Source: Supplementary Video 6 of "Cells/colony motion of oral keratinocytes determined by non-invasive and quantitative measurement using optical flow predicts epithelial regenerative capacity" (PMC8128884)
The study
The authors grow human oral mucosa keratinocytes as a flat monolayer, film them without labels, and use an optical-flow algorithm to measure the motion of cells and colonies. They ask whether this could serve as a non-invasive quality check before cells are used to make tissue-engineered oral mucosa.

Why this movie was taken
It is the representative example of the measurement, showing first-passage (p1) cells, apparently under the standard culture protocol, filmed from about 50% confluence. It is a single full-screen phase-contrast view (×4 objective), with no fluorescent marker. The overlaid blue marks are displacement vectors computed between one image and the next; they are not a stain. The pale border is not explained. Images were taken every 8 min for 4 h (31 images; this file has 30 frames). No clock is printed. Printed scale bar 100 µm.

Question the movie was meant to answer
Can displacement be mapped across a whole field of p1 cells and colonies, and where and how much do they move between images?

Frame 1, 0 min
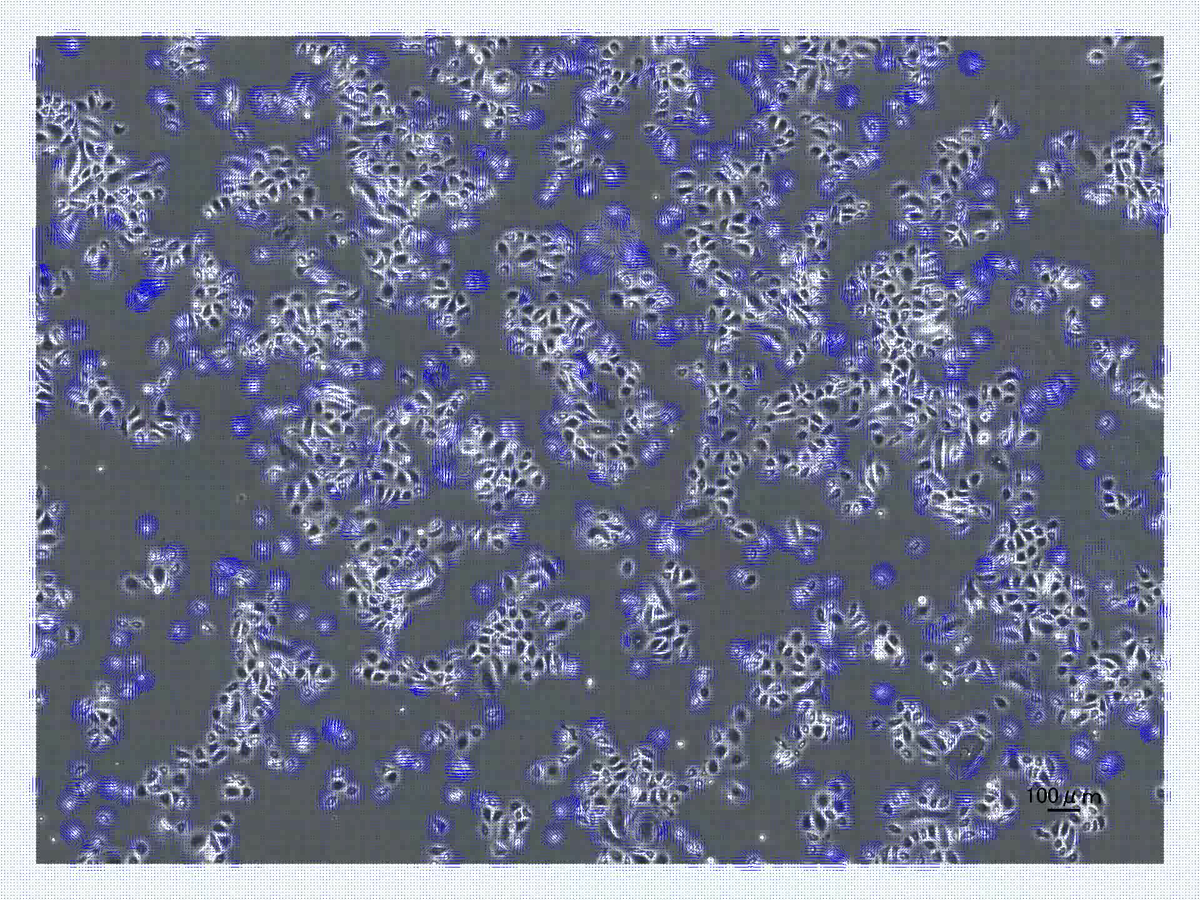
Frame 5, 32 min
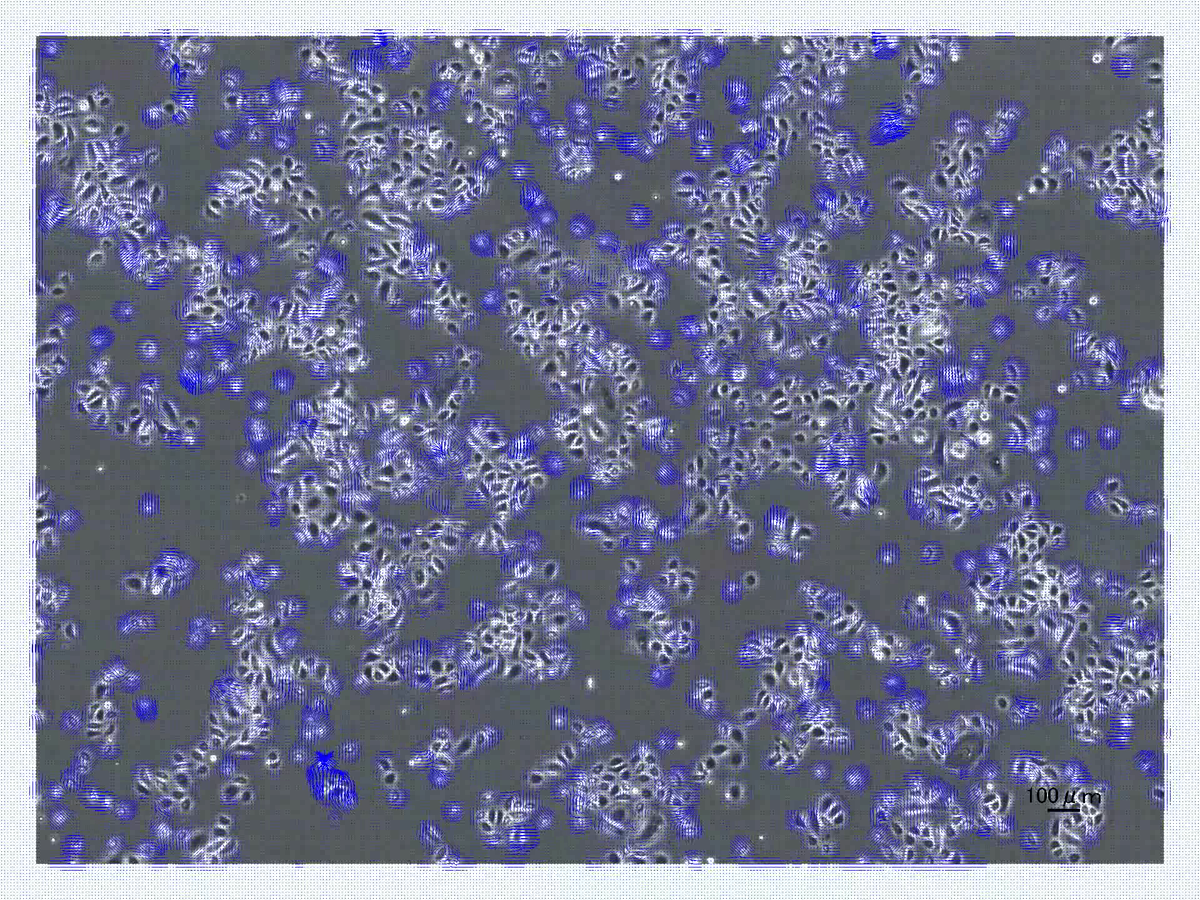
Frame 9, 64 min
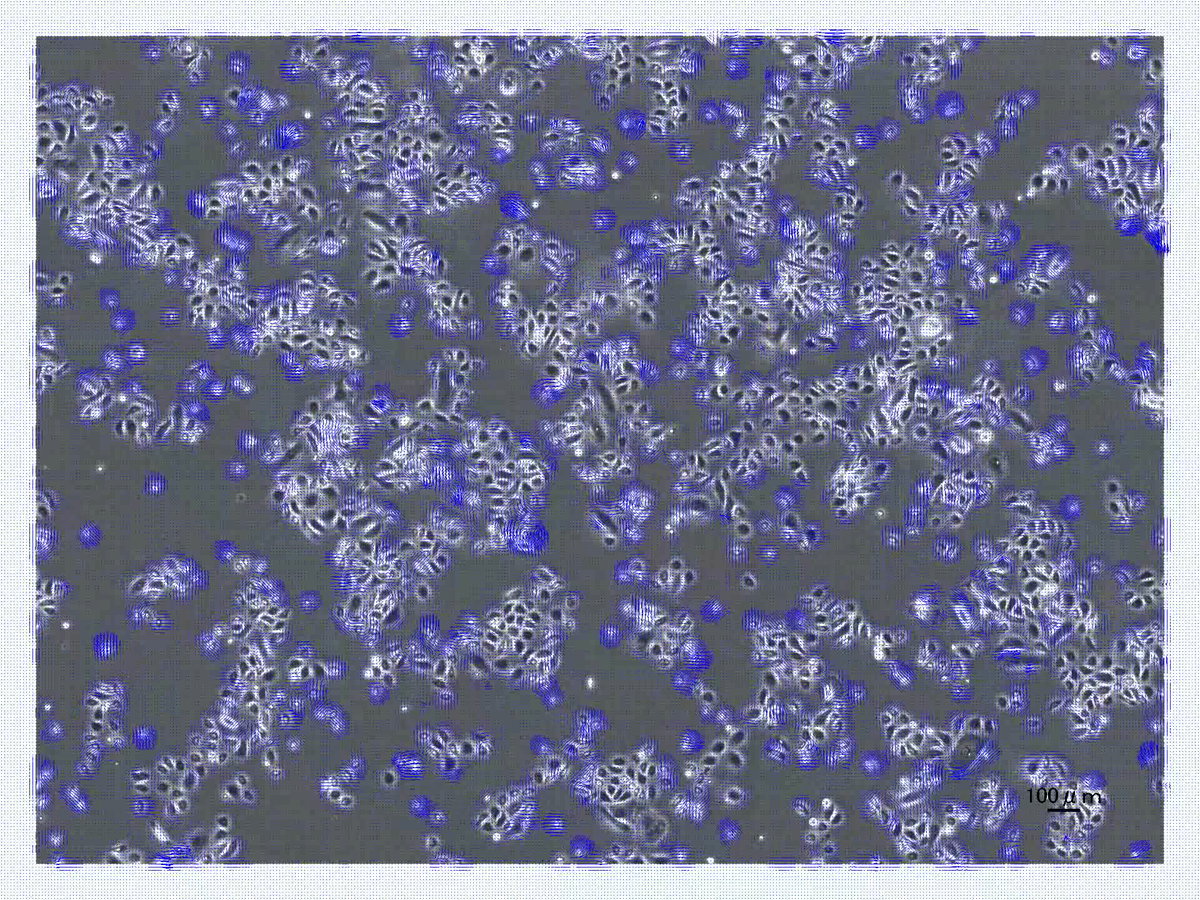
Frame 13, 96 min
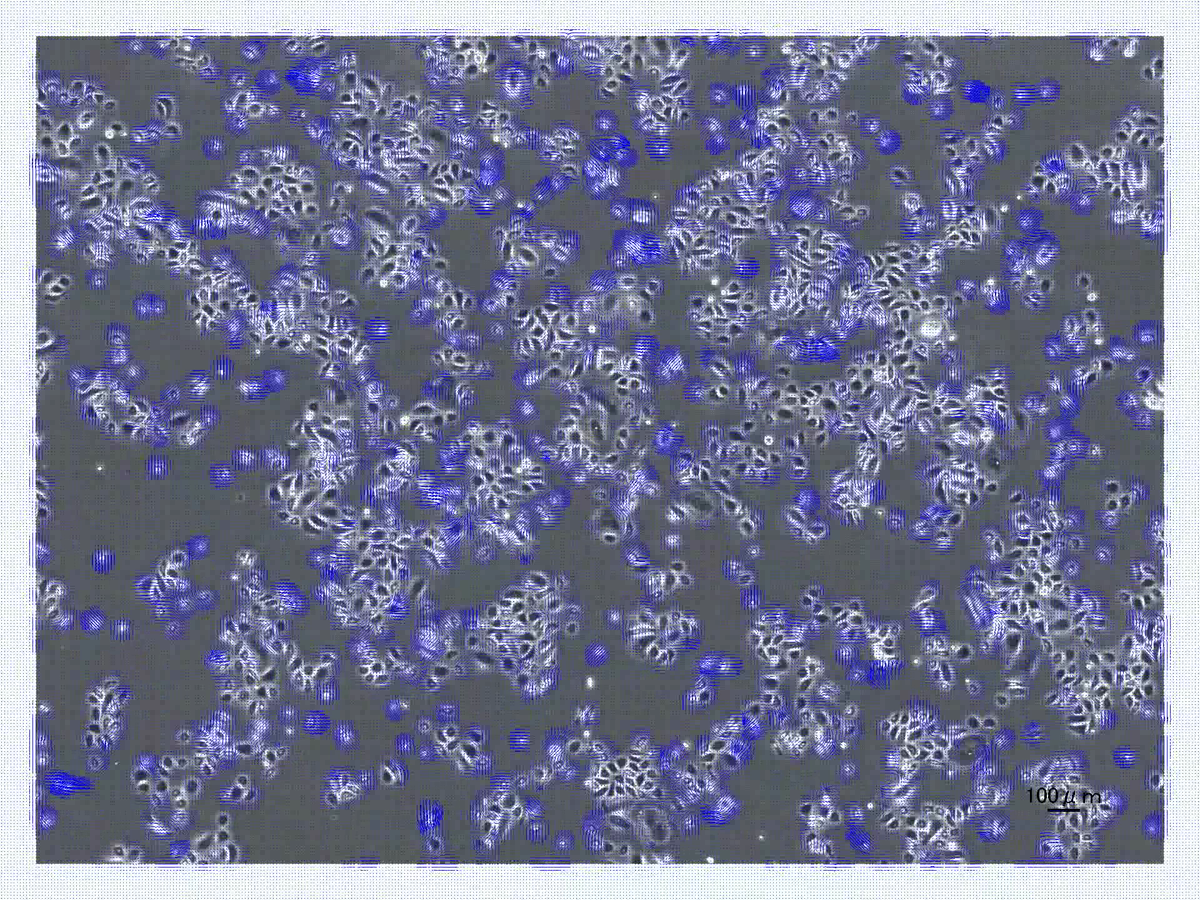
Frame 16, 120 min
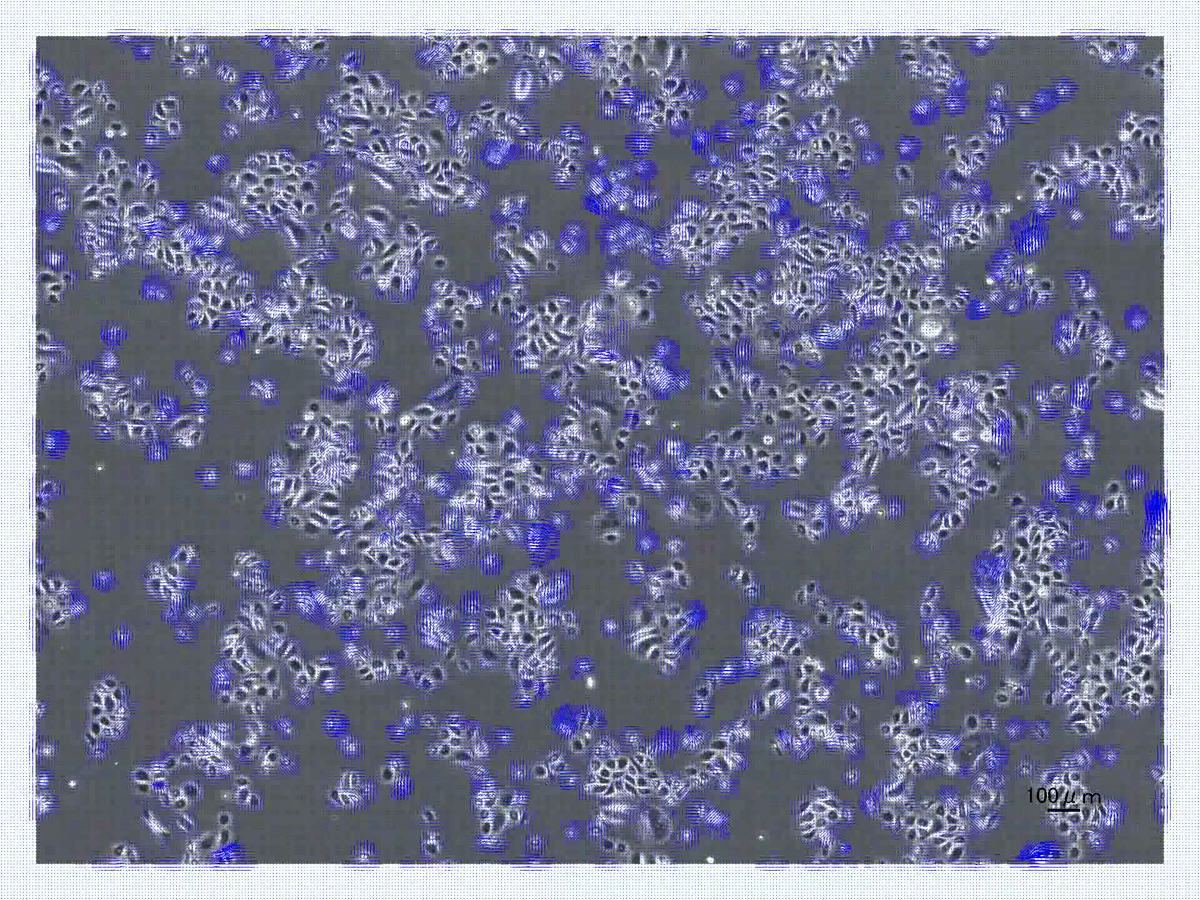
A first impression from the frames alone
Entry into and exit from mitosis may leave a dense-quiet-dense signature in the displacement map. Seen: the notes followed flat cells covered by dense vectors just before rounding, then nearly vector-free while round, then covered again as daughters spread. With more than 40 divisions in the field, part of the mapped displacement is shape change. Inference: a reported link between motion and proliferative capacity could partly arise because dividing cells themselves add displacement. It also suggests a label-free mitosis detector.

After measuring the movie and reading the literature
Dividing cells slightly lower the motion score
In this one movie, most of 118 dividing mouth-lining cells show a small bump in mapped motion as they round up, then go still for about half an hour and recover slowly, so division slightly lowers the motion score here instead of inflating it.

The reader proposed that division leaves a dense-quiet-dense trace in the displacement map, and that this might help create the reported link between motion and proliferation. Two tests could not be made: there is no nuclear label, and no second field has a raw version. Everything below is one field of one culture.

Supplementary Video 5 is the unannotated movie of the same field, in register, so divisions could be found in clean images. I curated 118 by eye, aligned the authors' overlay and my own optical flow to rounding, and compared them with 590 nearby non-dividing points.

The quiet phase is clear: 113 of 117 round cells move less than the control median, at 1.0 against 2.5 px per frame. The first dense phase is modest: overlay rises above the cell's own baseline in 79 of 115, but only 19% exceed the control 90th percentile, and my own flow shows no excess over controls. The second is only a return: after splitting, 46 of 108 exceed their earlier level. The full sequence holds in 25 of 108 cells in the overlay and 34 of 108 in my flow.

The brief burst probably reflects a flat cell contracting and brightening in place. Swapping the round cell into frozen surroundings produced 2.3 px of apparent motion without travel; brightening alone gave 0.7 px. The authors' algorithm could not be run, so this cause is inferred.

The larger inference fails in sign and size. Motion inside the division windows is below the field mean in 108 of 118, and masking them raises mean speed by 0.2-0.4%, or about 1% with three times as many divisions. Against own baseline the net loss is less uniform: 61 of 86 cells in the overlay, 50 of 86 in my flow. Across the 32 donors in Fig. 2, motion spans about 43-57 um/h, far more than this effect. As a detector, the vector drop finds 54% at 5% false positives, less than a brightness jump at 63%, though events were chosen partly by brightness.

The other overlay movies cannot confirm this: my detector matched only 60 of 143 hits in the main movie.

The source paper already states that motion ceases when cells divide, and brightening at rounding is an established label-free cue (PMC6414815). EGF/EGFR control of both motility and proliferation (PMC10392064) is a simpler basis for the correlation, untested here.

Conclusion: ordinary mitotic rounding, modestly visible in the vectors, negligible for the motion index in this field.

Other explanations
(a) The pre-rounding overlay burst is mainly a response to changing appearance in place (contraction plus brightening) rather than travel. For: at equal ILK speed the overlay is higher than expected in 84 of 118 cells (median +6.4); the non-translational residual rises (AUC 0.70, p=9e-12); a synthetic swap of the round cell into frozen surroundings gives 2.3 px of apparent motion (n=105; a true 2 px shift reads 2.0). Against a pure brightness artefact: brightening alone gives only 0.7 px. About 65% for shape change plus brightening as the main source; brightness alone about 15%. The authors' algorithm itself could not be run.
(b) Mothers travel faster before mitosis. For: small paired rises in ILK and TV-L1 from -16 min. Against: no excess over controls. About 15%.
(c) Dividing cells inflate the motion index (the reader's inference). Against: 108 of 118 windows are below the field mean and masking raises the mean. Under 3% for this field.
(d) Useful mitosis detector. For: density drop AUC 0.86. Against: 54% sensitivity at 5% false positives; brightness at the round stage AUC 0.96 and a brightness jump 63%. Events were picked by brightness and roundness, which favours the brightness cue. Non-dividing round bright cells are also stationary (rows 20, 29, 31).
(e) Selection: choosing stationary round cells exaggerates the quiet phase, and the loose detector shows a similar bump with mostly non-division hits, so the bump is not specific to division.

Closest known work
Nearest: PMC8128884 (source, opened): states that motion ceases when cells divide, no traces. PMC6414815 (opened, passages): phase-contrast brightness rises immediately before mitosis because cells round up; mitoses found by circular Hough transform. Same cue; shape and brightness rather than displacement. Left as new: only the aligned numbers for this field and the size and sign of the effect on the index.
PMC6904747 (opened, word search): optical-flow speed of keratinocyte colonies linked to proliferative capacity; no mitotic correction found by that search.
PMC10392064 (opened, word search): same group; EGF/EGFR regulates both motility and proliferation, an alternative basis for the correlation.
PMC4696517, PMC10165398, PMC10878516: titles/openings only (rounding mechanics; label-free mitosis detection).

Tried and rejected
A strict saturated-disc detector missed ring-shaped mitotic cells; replaced by a looser one plus eye curation. The automatic detector on overlay movies failed validation. Flat and bright mothers separately: overlay pattern the same in both; in flat mothers ILK speed shows no pre-rounding excess over controls (2.0 vs 2.3). 10 px discs: same overlay pattern. A purely brightness-driven account of the burst was weakened by the synthetic control. A literature search on division and velocity fields returned only unrelated fluid imaging.

